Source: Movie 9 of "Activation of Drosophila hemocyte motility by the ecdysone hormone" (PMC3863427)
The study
The authors take hemocytes (blood cells, mostly macrophage-like plasmatocytes) from Drosophila larvae and white pre-pupae, culture them on collagen IV, and test whether the moulting hormone 20-hydroxyecdysone and its receptor EcR influence their shape, movement and cytoskeleton.

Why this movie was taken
It tests the receptor's role. Early third-instar larval hemocytes expressing a dominant-negative EcR (UAS-EcRB2(F645A); in Movie 10, UAS-EcRA(W650A)) were incubated with ecdysone for 3.5 h, then filmed. The legend gives the hemocyte driver as HmL_GAL4; the main text cites Movie 9 for He_GAL4, so the driver is unsure. Single brightfield panel, no fluorescent marker; yellow is only text and scale bar. Stated rate 1 frame per 15 s; printed clock 00:00 to 20:00, taken as min:s. Some file frames are repeats. Scale bar 10 µm.

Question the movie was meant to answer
How do the shape, membrane edge and position of these cells behave over time in culture with ecdysone?

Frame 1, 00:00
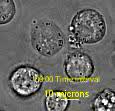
These are hemocytes, probably mostly plasmatocytes, the macrophage-like cells that patrol the larval blood and engulf debris and microbes. On collagen IV, such a cell can grip the substrate through integrins and push out a thin, actin-driven lamella. Its outline then depends on the balance between actin protrusion, adhesion and myosin-driven cortical tension. Around pupariation, ecdysone binds EcR with its partner Ultraspiracle and changes transcription, and plasmatocytes are known to become more motile and phagocytic (PMC3812043). Here dominant-negative EcR should block that transcription, so the film asks how the cells behave when hormone is present but its receptor is disabled.

After 3.5 h with ecdysone, most cells remain compact and rounded. Their thick, refractile rims suggest tall bodies under cortical tension, with no broad lamella visible. One cell differs: its pale, low-contrast, teardrop-shaped body suggests that it has flattened onto the collagen, so spreading is not uniformly absent. Dark granules and bright vacuoles fill the cells, and one at the field's edge is packed with large vesicles, perhaps phagosomes or a sign of stress. The largest round cell carries a bright bead about 2 µm across on its surface and, beside it, a granular cluster; each could be debris, a cell fragment or a bleb. One frame cannot show whether any edge is moving.

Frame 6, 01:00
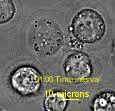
The flattened cell shifts slightly away from its large neighbour and reshapes its edge, while the rounded cells hold their shape. Its tapered corner has filled out into a rounder outline. The margin away from the large cell advances about 1 µm, the facing granules draw back by about 1 µm, and most dark granules move the same way by 0.5-1 µm. Margin and contents move together, so this looks more like a small sway of the whole body, with protrusion on one side and retraction on the other, than a lamella advancing ahead of still organelles. The large cell hardly moves meanwhile, so stage drift does not explain it.

The rounded cells remain in place without a broad lamella, consistent with cortical tension outweighing protrusion. They are not inert: granules and vacuoles rearrange between successive time points, suggesting active internal transport, though diffusion and focus contribute. The bead and granular cluster stay beside the large cell, with no sign of uptake. Blocking EcR might limit spreading, but without control cells this minute cannot show that.

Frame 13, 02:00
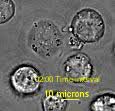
The rounded hemocytes can still make fast edge protrusions, even though they stay in place. The largest one, or a thin sheet continuous with it, pushes a pointed, clear membrane flap about 5 µm toward the flattened cell. The flap appears near 01:30, is sharpest at 01:45 and is already blunter and narrower by 02:00. Such growth within half a minute fits an actin-driven ruffle, though a pressure-driven bleb is possible.

Below it, the granular cluster has gained a curved membrane-like border, so it is more likely a thin, granule-bearing extension of the cell than the loose debris I suggested, although wrapping of debris is possible. The middle round cell develops a notch and shoulder, suggesting locally uneven cortical tension.

The flattened cell's outer margin does not clearly advance further, and its side facing the large cell draws in slightly, near a new thin fold. Dominant-negative EcR therefore has not abolished edge activity here; whether it weakens stable, adhesive spreading needs controls.

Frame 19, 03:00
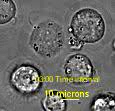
These hemocytes make edge protrusions that rarely last, so activity is not becoming stable spreading. The large cell's flap is a faint curved edge at 02:15 and almost gone by 02:30, about a minute after it appeared; the bead at its base, present from the start, stays on the cell surface. Either a ruffle that failed to anchor or a retracting bleb fits, though a very thin sheet could persist unseen.

The bright rounded cell bulges to a point at 02:15-02:30, then is nearly round again by 03:00. Cortical tension, probably myosin-driven, may be pulling it back. A pale, round knob grows from the upper-edge cell by 02:45-03:00, and a smaller one from the middle cell.

The flattened cell sends a single thin line about 5 µm out from its outer corner, clear by 02:30, and this line swings toward the upright by 03:00. A line that pivots about a fixed base without enclosing a sheet suggests a flexible filopodium or retraction fibre more than a lamella. The body meanwhile sways back toward the large cell by about 1 µm, undoing its earlier shift, so there is no net advance. Whether disabled EcR causes this poor stabilisation remains untested here.

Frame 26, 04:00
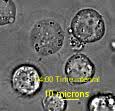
The cells keep making small protrusions and taking them back, without moving off. The flattened cell loses its outer-corner line: it stands nearly upright at 03:15-03:30, is shorter and fainter by 03:45 and gone at 04:00, leaving a rounder outline. That fits a thin filopodium or retraction fibre being withdrawn, although it could have left the focal plane. A dark speck and, by 04:00, a fine line now lie just outside its lower margins; these might mark a new fold, or be drifting debris.

The upper-edge cell takes its pale knob inside. The knob, about 2 µm across, sits outside the rim until 03:30, straddles it at 03:45 and lies within the outline at 04:00, still as a discrete bright sphere beside the granules. A recovering bleb should merge with the surface, so engulfment of an attached vesicle, or a margin spreading past it, fits better, though overlap from above is possible. The same cell's dark rim pales as this happens, suggesting that it is flattening.

In the middle round cell, the side knob merges into a smooth shoulder about 1 µm further out, while a small loop bulges from its base around 03:30-03:45 and is less distinct by 04:00. That behaviour does suggest blebs, where a rebuilt actomyosin cortex recovers lifted membrane. The large cell retains its bead and granular extension.

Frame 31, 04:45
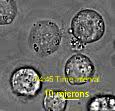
The flattened cell is shifting its contents away from the large round cell while staying largely in place. After 04:15 its facing margin draws in by roughly 1-2 µm, and nearby granules move with it, as the faint opposite margin extends by perhaps 1 µm. Contraction of actomyosin on one side with weak protrusion on the other could produce this, an early hint of polarity rather than established migration. Faint loops and specks appear in the vacated gap by 04:30, perhaps a thin fold or retraction remnants. The speck noted outside its margin at 04:00 fades by 04:30, so it was more likely debris than a new sheet.

The middle round cell keeps its basal loop until 04:30, then largely absorbs it into a smooth, slightly expanded outline, consistent with cortex rebuilding beneath a bleb. The bright cell changes its contour slightly without spreading. The large cell's granular extension loses its distinct curved border, perhaps through membrane rearrangement, although focus could contribute.

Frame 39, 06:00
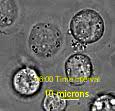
The rounded hemocytes are pulling in surface bulges while sending out new, faint protrusions, and none moves off. The bright cell loses its ragged contour by 05:15 and tightens into a smoother, slightly smaller circle, as expected if cortical actomyosin is contracting, although focus could affect its apparent size. Over the same minute a blurred projection persists beside it, toward the flattened cell, and by 06:00 appears joined to its rim. It may be a ruffle or bleb lifted above the focal plane. The middle cell draws in its shoulder by about 1-2 µm.

The flattened cell does not continue the polarity I suggested at 04:45: the nearby fold fades, and a thin, granule-free margin again extends about 1 µm toward the large cell, while its top edge retracts. It is swaying back and forth rather than setting off. The upper-edge cell, by contrast, has been spreading: its rim is paler than at the start and its margin stands roughly 1-2 µm further out, as if a thin lamella were advancing over the collagen. Beyond it, a fine wavy line appears by 05:45 and strengthens, possibly the ruffled edge of that lamella, though debris remains possible.

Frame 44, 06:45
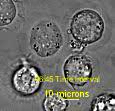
The hemocytes are building new, narrow protrusions while their bodies stay in place. From the large cell, a bright, curved fold appears around its granular extension, first as a faint crescent at 06:30, then reaching the cell's edge by 06:45. This strengthens the idea that the cluster is tied to the cell's membrane, perhaps by an actin-driven ruffle, though wrapping of debris remains possible. At the base of the middle cell, a fine spike about 3 µm long emerges over the same 30 seconds, resembling a filopodium or the edge of a thin fold.

The bright cell's projection sharpens into a necked process rooted in its rim, so it is unlikely to be separate debris. Inside that cell, granules now border a rounder central zone, possibly the nucleus. The flattened cell regains about 1 µm of pale margin along its top, reversing the retraction seen at 06:00. Fine lines also appear beside the upper-edge cell, but edges sharpen across the field, so a focus shift may reveal some of these structures.

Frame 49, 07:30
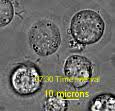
The hemocytes are withdrawing most of the protrusions they built a minute ago, leaving fine processes around largely stationary bodies. The bright cell's necked process shortens by 07:00, becomes a stub by 07:15 and is replaced by a low, curved fold against the rim at 07:30. Actin disassembly with cortical contraction could pull it back, though it may also be tipping out of focus. The large cell's bright fold holds until 07:00, then collapses among its granules.

The upper-edge cell's visible margin draws in by about 1-2 µm while a forked, 4-5 µm process sharpens beside it. A retraction fibre, still adhering as the membrane withdraws, fits better than a new filopodium, and it makes debris less likely. The middle cell's basal spike becomes part of a slightly expanded, rounder base. The flattened cell loses about 1 µm of margin facing the large cell and regains a faint opposite edge, but most granules do not follow, so there is still no clear migration.

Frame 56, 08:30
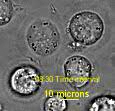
The bright hemocyte keeps replacing one short-lived protrusion with another while its body stays round and in place. Its low fold disappears at 07:45, and by 08:00 a thin spike points toward the flattened cell. By 08:15-08:30 only a curved line and a dark, elongated speck remain, with no visible link to the rim, perhaps a retraction remnant that has broken free or a drifting particle. A second dark projection appears on the side facing the middle cell from 08:00. Granules now crowd the central zone I suggested might be nucleus, so that identification is less secure.

A separate small rod, about 3-4 µm long, shows between the flattened and large cells at 07:45, 08:15 and 08:30, at a different place and angle each time. It is free in the medium, either debris or a bacterium, and neither phagocyte has taken hold of it.

The flattened cell's dark granules become more spaced around its periphery, suggesting organelle movement without lasting advance of the edge. The upper-edge cell's forked process fades into short pieces, perhaps by thinning or partial detachment, which fits a retraction fibre. The large cell's granular extension looks more compact and refractile, possibly gathering in or lifting, though focus contributes. Edge turnover still produces neither stable spreading nor migration.

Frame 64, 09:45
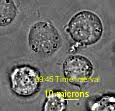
The hemocytes are still trading one edge for another, but the upper-edge cell now makes one of the clearest advances so far. Its fine process sharpens at 09:00, then by 09:45 its pale margin moves out about 2 µm into the region that process occupied. A lamella re-advancing along an adhesive fibre would explain this, although flattening of the whole cell is possible.

The bright cell raises a curved fold on its side away from the flattened cell at 09:00. The fold is sharpest at 09:15 and largely gone by 09:45, leaving an angular outline, as if cortical contraction were uneven. The speck it shed drifts to the flattened cell's margin by 09:00 and fades. The middle cell narrows its rounded base into a point, then a short tail, while its upper body widens slightly, probably retracting around a remaining attachment.

The free rod touches the flattened cell's margin at 08:45 but is clear of it by 09:00, so brief contact did not lead to capture. The large cell's bead turns from a pale ring into a dark sphere by 09:45 without leaving the rim, probably as its height changes relative to focus. That cell's granular extension becomes a beaded strand reaching toward the middle cell, so the gathering-in suggested at 08:30 did not continue. No cell body has clearly migrated.

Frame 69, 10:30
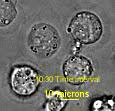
The large hemocyte begins to draw its bead in, the middle cell takes back its tail, and a granular extension swings between them, all without either body moving off. From 10:00 to 10:30 the dark bead sits at the tip of a small cone of the large cell's outline, as if membrane were being pulled up around it. That geometry resembles an early phagocytic cup, though a bead merely stuck to a taut membrane would look similar. The loop beside it has disappeared.

The middle cell's basal point is blunter by 10:15 and its base is smoothly rounded at 10:30. A last attachment letting go and actomyosin tension rounding the cortex would explain this, supporting the retraction suggested at 09:45. The large cell's beaded strand straightens from 10:00 and by 10:15-10:30 appears to reach the middle cell's upper rim. It may be a membrane bridge, but brightfield cannot separate adhesion from overlap.

The flattened cell becomes more circular as its upper corner draws in, and a pale, round zone emerges among its granules, possibly a vacuole or the nucleus. The vesicle-packed cell shows larger, clearer vacuoles by 10:15, through fusion or swelling, though focus may contribute.

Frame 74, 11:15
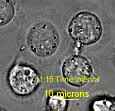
The large hemocyte closes its rim around the bead. Still protruding at 10:45 and level with the rim at 11:00, the bead lies in line with a nearly rounded outline by 11:15 and remains a sharp dark sphere with a bright halo. A bleb would lose its separate identity as it recovered, so uptake of an attached particle is now the better reading, although without a label it might instead have slid over the cell's upper surface.

The bright hemocyte starts a new process from its upper corner at 11:00, and by 11:15 this is a blunt projection about 3 µm long with a faint dark flank. A refractile, elongated speck, about 4 µm long, lies farther out beside the flattened cell. No continuous link between them is clear, and its size matches the rod that drifted past earlier, so it is probably a free particle rather than the tip of a long process.

The upper-edge cell retracts its margin by about 1-2 µm and loses its angular corner, undoing most of its 09:45 advance, so that lamella was not stabilised. The large cell's beaded strand still meets the middle cell, which pushes out a pointed flap, about 2-3 µm, from its far side. The flattened cell's pale zone vanishes by 10:45, making the nuclear identification suggested at 10:30 less secure.

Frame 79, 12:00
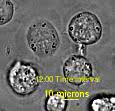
The bright hemocyte extends its process to about 4-5 µm and then begins to take it back. The process is longest at 11:30, becomes a stub at 11:45 and a pointed bulge in the rim by 12:00. Actin disassembly and cortical tension could reel in the membrane. The speck is no longer beside the flattened cell at 11:30, and from 11:45 a dark rod of about the same length, some 4 µm, lies outside the bright cell, farther away at 12:00. It moves independently of the shrinking process, so it is most likely a free particle, debris or a bacterium, and not a piece of the cell.

The large cell's bead now lies just inside a continuous dark rim, from 11:45 onward, as expected if it has been engulfed.

The middle cell keeps its side flap as a narrow spike until 11:45, then withdraws most of it. The large cell's strand persists, but its far end slides about 3 µm along the middle cell's rim, so any contact there is not a fixed adhesion; overlap remains possible. The flattened cell's upper margin extends about 1 µm, with nearby granules shifting slightly, within focus uncertainty.

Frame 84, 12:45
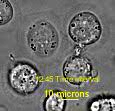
The bright hemocyte finishes rounding up while a free rod drifts past it. Its pointed bulge is nearly flat by 12:15 and absorbed into a smooth rim by 12:45, as expected if cortical tension is recovering membrane from the failed process. The rod, about 4 µm long, comes close to that rim by 12:15 and stays beside it to 12:45, changing angle. It keeps a gap from the cell in most frames and shows no clear tether, so passing contact with debris or a bacterium is likelier than a retraction remnant being reeled in. No membrane wraps it.

The middle hemocyte extends its edge instead: where its flap was withdrawn, a clear, rounded bulge appears faintly at 12:15 and is about 4 µm across by 12:45. Its smooth, granule-free shape suggests a pressure-driven bleb more than a flat lamella. A short tail also appears at its base.

The large cell moves its dark bead about 1 µm inward from the rim. Its beaded strand still spans the gap, but the far end slides back about 2-3 µm, again arguing against a fixed contact. The flattened cell hardly changes its outline.

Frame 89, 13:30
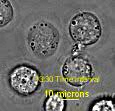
The middle hemocyte takes back its bulge while its tail lengthens and then shortens, so its edge is still being recycled around a stationary body. The clear bulge has mostly collapsed by 13:00 and leaves only a faint, uneven fringe at 13:30. Rapid recovery by a rebuilt actomyosin cortex supports the bleb interpretation. The basal tail extends to roughly 3 µm at 13:00, then becomes shorter and fainter, as a retraction fibre or thin protrusion might.

The large cell carries its bead onward: the dark sphere with its bright halo moves several micrometres around the inner edge of the rim, away from where it entered. Movement beneath the cortex fits transport of a new phagosome, though a particle riding on the upper surface could travel the same way. The cell's beaded strand thickens into a granular cluster, and its far end shifts slightly toward the flattened cell, probably by membrane gathering or folding.

The rod beside the bright hemocyte turns and moves farther out by 13:00 and has left view at 13:15, so the cell did not hold it and remains round. The flattened cell rearranges its granules without clear edge advance.

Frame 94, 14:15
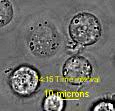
The large hemocyte swings its granular extension off the middle cell, so the bridge between them was not a lasting adhesion. The cluster still spans the gap at 14:00; by 14:15 its free end has moved about 3-4 µm toward the flattened cell and frayed into fine strands, with only a faint line perhaps left in the gap. Such a quick turn fits a flexible membrane process losing its hold, possibly helped by fluid movement.

The middle cell becomes smoothly round as its uneven fringe disappears by 13:45, completing the bleb recovery. Its tail persists and reaches roughly 3-4 µm at 14:15; it may be a retraction fibre. The flattened cell's outline fades and it widens slightly, suggesting thinning, though focus contributes. Short radial spikes now fringe the vesicle-packed cell, possibly filopodia or retraction fibres.

A rod-like particle returns from the field's edge toward the bright cell, turning as it nears. It is probably the one that left at 13:15, and it could be debris or a bacterium. No uptake is visible.

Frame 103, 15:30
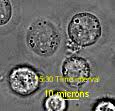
The hemocytes are still turning over narrow edges, and none of these becomes a stable lamella. The bright cell sharpens a small spike on its lower side, most pointed at 15:00, then absorbs it by 15:30 as a faint loop rises toward the middle cell. This again fits local actin protrusion followed by cortical recovery.

Between the flattened and large cells, a fine line roughly 5-6 µm long shows at 15:00-15:15 and is gone at 15:30, perhaps a fold or the edge of a very thin sheet. The flattened cell's outline is clear again by then, so the fading I read as thinning at 14:15 was at least partly focus.

The middle cell's tail broadens into a V by 14:30-15:00, then shortens and fades, suggesting a retraction fibre or membrane fold losing tension. The large cell's frayed extension regathers into a cluster.

The rod moves away, returns and turns beside the bright cell, so it is not held; it could be debris or a bacterium, and no engulfment is visible.

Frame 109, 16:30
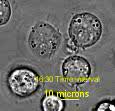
The flattened hemocyte pulls itself in on most sides while sending fine processes out toward and below the large cell, so its edge is again active without carrying the body away. Its top and outer margins retract by about 1-1.5 µm, and the nearby granules follow, suggesting cortical contraction. Two dark specks in the gap at 16:00 become part of an angular corner by 16:15-16:30, when fine spikes also appear at its base. These could be small ruffles or filopodia, or retraction fibres still holding as the cell contracts; sharper focus may help reveal them.

The middle cell bulges a clear, thin-edged fold around its tail at 15:45, then largely withdraws it, leaving a short, kinked tail that resembles a retained attachment. The large cell's cluster contracts into a curved band, perhaps membrane folding. The bright cell loses its faint loop by 15:45 and rearranges its granules inside a round rim. The rod leaves view by 16:00, so the cell did not capture it.

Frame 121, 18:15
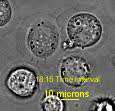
The middle hemocyte takes its last tail back into a rounder, slightly larger body while its neighbours keep remodelling their edges without moving off. The tail shortens to a nub by 17:30 and is gone by 18:15. The cell's base extends about 1 µm and its dark rim thins, so it may be starting to flatten, though focus also seems to shift around 18:00.

The bright cell carries a thin fold on its side toward the middle cell from about 16:45 to 17:30. Its rim is notched there by 18:00, then flattens into an angular outline with a groove inside at 18:15, which suggests uneven cortical contraction.

The large cell's granular extension swings toward the flattened cell and compacts into a bright, stalked cluster, again behaving as a flexible process. The flattened cell loses its corner by 17:00, so those spikes were not stabilised. At 18:15 a faint arc spans the gap to the large cell, perhaps a fine fibre or the edge of a thin sheet. The short radial spikes around the vesicle-packed cell, seen since about 13:30 and fainter in between, are distinct again at 18:00-18:15; their return suggests lasting filopodia or retraction fibres that pass in and out of focus.

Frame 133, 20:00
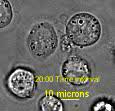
The large hemocyte appears to gather in a thin process, so the film ends as it began, with edges active around bodies that stay put. The faint arc in its gap with the flattened cell becomes a sharp, wavy line about 10 µm long at 18:30, with its lower end near the granular extension by 18:45. It breaks up by 19:00, lies against the large cell's rim at 19:30-19:45 and leaves a small loop at 20:00. A single sinuous line with no sheet behind it favours a slack retraction fibre or filopodium recoiling into that cell, though a ruffle's edge is possible and flow could move a loose fibre too. The stalked cluster meanwhile loosens into a broader patch of granules.

The bright cell loses its groove by 18:45 and draws out a pointed lower corner. The middle cell keeps a thinner, fuzzier rim toward the large cell than it had at 16:30, so slight flattening remains possible, and it shows a pale internal zone, perhaps a vacuole. The lower-edge cell widens by about 1-2 µm, possibly late spreading.

Over 20 minutes, no cell clearly migrates or forms a lasting broad lamella. That is consistent with EcR promoting stable spreading and movement, but this film alone lacks the receptor-competent and hormone-free controls.

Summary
Hemocytes balance actin-driven protrusion and integrin adhesion against cortical tension. Here cells carrying dominant-negative EcR, with ecdysone present, mostly stay tall and round; one is flattened throughout. Their edges remain active, but protrusions fail to become lasting advances. The large cell's flap comes and goes within about a minute (01:30-02:30). The bright cell extends a 4-5 µm process and withdraws it (11:00-12:45). The middle cell raises and recovers a clear, bleb-like bulge (12:15-13:45). The upper-edge cell spreads by 1-2 µm to 06:00, retracts by 08:30, re-advances about 2 µm by 10:30 and retracts again. The flattened cell sways back and forth by about 1 µm, most regularly in the first nine minutes, and ends about 1 µm narrower. The large cell's granular extension swings toward the middle cell (10:15), then away (14:15). Bodies shift by about 2-3 µm in broadly the same direction, as does a small background speck, so much of this is probably shared drift. Actin, adhesion and tension are inferred, since nothing is labelled.

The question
The movie answers the descriptive question fairly clearly: rounded cells stay largely round, membrane edges protrude and retract, and cell bodies remain nearly in place. Frames at 00:00, 04:45, 09:45, 13:30 and 20:00 show the retained shapes and positions; 01:30-02:30, 11:00-12:00 and 12:45-13:45 show the edge turnover. The flattened cell shows that spreading is not wholly absent.

It answers the receptor's role only partly. In the study's receptor-competent, ecdysone-treated control (Movie 6), two cells are teardrop-shaped or elongated for much of the film, and one repeatedly rebuilds a bundle of long processes at one pole. Its hormone-free wild-type larval cells (Movie 2) are round to oval, stay put and carry fine fringes. The present cells look more like the latter, as expected if EcR is needed for the hormone to polarise them. Each film shows few, selected cells. In other work, untreated third-instar hemocytes do not migrate and tend to spin in place, while pre-pupal ones migrate (PMC3252279), and EcR-blocked hemocytes fail to disperse in pupae (PMC3812043). Counts across many fields are still needed.

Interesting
1. Active edges without lasting spreading suggest that adhesion or protrusion stability, rather than protrusion itself, is limiting. The flattened cell's sway, with a period near 3.5-4 minutes and opposite edges moving in opposition, hints at alternating protrusion and contraction. Confidence is moderate; some folds may be blebs. Labelled F-actin, myosin and talin, with mild myosin inhibition, would separate these causes.

2. The large cell probably engulfs a surface bead. The bead, about 2 µm across, stays outside the rim for ten minutes, sits in a cone of membrane at 10:00-10:30, has the rim closed outside it by 11:45, and then moves inward to about 5 µm from the cell centre by 20:00. The upper-edge cell takes in a pale knob in the same way at 03:30-04:00. This would mean that uptake is not abolished. Confidence is moderate, because either could lie over the cell; a membrane dye, pH-sensitive particles and z-stacks would tell.

3. A free rod about 3-4 µm long, possibly a bacterium, passes or touches cells at 07:45-09:15, around 11:15-13:00 and at 13:45-15:45 without capture; it may be one particle or several. The large cell's granular extension, which changes between cluster, strand and stalk, remains unidentified. A DNA stain and organelle markers would identify both.

